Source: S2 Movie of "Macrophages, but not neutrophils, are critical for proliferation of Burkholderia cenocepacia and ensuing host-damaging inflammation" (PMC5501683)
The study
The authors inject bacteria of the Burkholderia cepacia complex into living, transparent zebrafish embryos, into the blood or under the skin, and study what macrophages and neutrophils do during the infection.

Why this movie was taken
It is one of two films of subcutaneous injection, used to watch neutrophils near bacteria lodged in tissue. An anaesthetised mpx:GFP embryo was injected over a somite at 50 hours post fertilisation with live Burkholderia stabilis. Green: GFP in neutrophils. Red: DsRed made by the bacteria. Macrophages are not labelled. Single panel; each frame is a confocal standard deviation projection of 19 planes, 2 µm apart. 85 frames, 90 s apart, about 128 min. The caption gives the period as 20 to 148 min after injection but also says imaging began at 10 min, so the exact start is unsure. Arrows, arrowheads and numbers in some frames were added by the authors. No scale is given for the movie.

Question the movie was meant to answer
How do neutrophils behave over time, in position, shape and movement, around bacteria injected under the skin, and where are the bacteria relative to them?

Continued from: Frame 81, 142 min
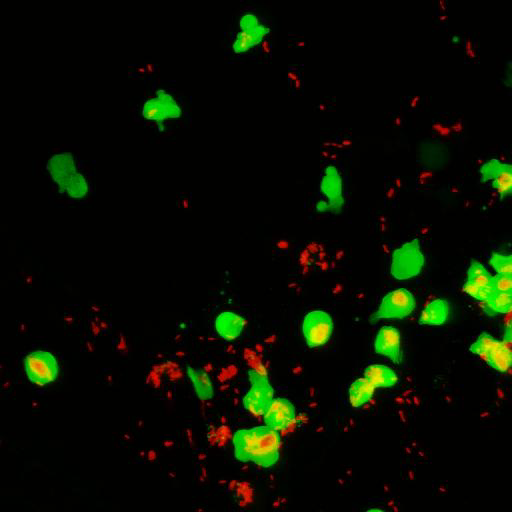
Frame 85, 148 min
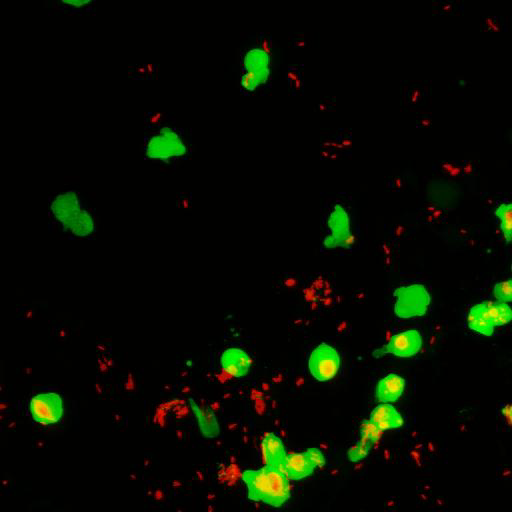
Neutrophil 8 probably lyses between 143 and 145 min, so death continues to the end of the film. Bright cytoplasm at its position gives way within one interval to a faint GFP haze that soon fades, implying membrane rupture rather than simple departure. It lies at the edge of view, so its bacterial load cannot be judged.

The survivors still move, rejoin and probably clean up. The neutrophil pressing onto neutrophil 2's clump covers nearly all of it by 148 min, which suggests that bacteria freed by lysis can be taken up again, although cover and uptake look alike in projection. The lightly loaded cell meets 8's cluster by 143 min, just before the loss, and stays bright in a compact group afterward. The trailing loaded cell rounds, sends out a broad lobe at 145 min, then touches the remaining pair by 148 min. That chain reforms, weakening my suggestion of fading adhesion.

Overlap is not always uptake: a rod seen within a lobed outlying neutrophil stays fixed as the cell drifts away, so it lay outside. In contrast, large loads have travelled with their cells. The neutrophils therefore engulf many bacteria, but repeated lysis returns some to the tissue, leaving bare clumps and free rods.

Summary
Neutrophils find tissue-lodged *B. stabilis*, engulf many, and later often die with their load. At 20 min about a dozen crowd one end of the deposit. By 32 min they have swept through its nearer part, and DsRed area outside neutrophils has halved; by 41 min it is about a third of its start, with DsRed masses travelling inside moving cells. From 41 to 63 min loaded cells repeatedly cluster and disperse, while many rods nearby stay free. From about 52 min some loaded cells round up and settle. Two burst at 72 to 73 min, losing GFP within one interval and leaving compact bacterial clumps. Seven more losses follow by 145 min, the last only probable and one gradual, while other loaded cells keep crawling. Another neutrophil apparently releases its load at 131 min but keeps its GFP. Rapid GFP loss with haze fits membrane rupture; its trigger is unknown. The wound, bacterial products and signals between neutrophils could all drive recruitment. Uptake therefore removes free bacteria only partly, and lysis returns some to the tissue, where neutrophils may take them up again.

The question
The movie answers this partly. Position and shape are clear: neutrophils converge (20 to 37 min), form changing clusters (50, 84 min), then thin into smaller groups and single cells (114, 148 min). They range from stretched or lobed to round, and heavy loads do not prevent crawling. Tissue drift means movement must be judged against the rods. Bacteria are first mostly outside neutrophils, then many are inside, shown best by loads that move with cells and stay behind after lysis (72 to 73, 93 to 108, 121 to 122, 134 to 137 min). Many rods remain free, including a further deposit that drifts through the view from about 48 min without being reached. Projection leaves individual overlaps uncertain, and bacterial survival and macrophage roles are not shown.

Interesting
1. Neutrophils lyse in different ways: most abruptly, some after 10 to 20 min as spheres, but neutrophil 5 slowly and without rounding. Several death pathways, or one with variable membrane repair, could explain this. I am confident of GFP loss, not of mechanism. Test with a membrane-impermeant DNA dye, DNA-release imaging, and caspase, gasdermin or RIPK inhibition, comparing killed bacteria and sterile injection.

2. Bacteria may leave or occupy a neutrophil without killing it at once. Neutrophil 4's bacteria lined a dim lobe from 99 min while its total GFP fell only about a tenth, then recovered, before it burst at 134 to 137 min; another cell shed its load at 131 min and kept about nine tenths of its GFP. A swollen vacuole and non-lytic expulsion are my best readings; overlapping cells are the alternative. Test with unprojected stacks, a membrane marker and sparsely photoconverted neutrophils.

3. The large cluster repeatedly tightened and loosened (37 to 95 min) while nearby rods stayed free. Local neutrophil signals or adhesion may hold cells away from targets. The pulsing is clear; its cause is a guess, and depth may explain some missed rods. Test by tracking in three dimensions with leukotriene B4 or integrin blockade.

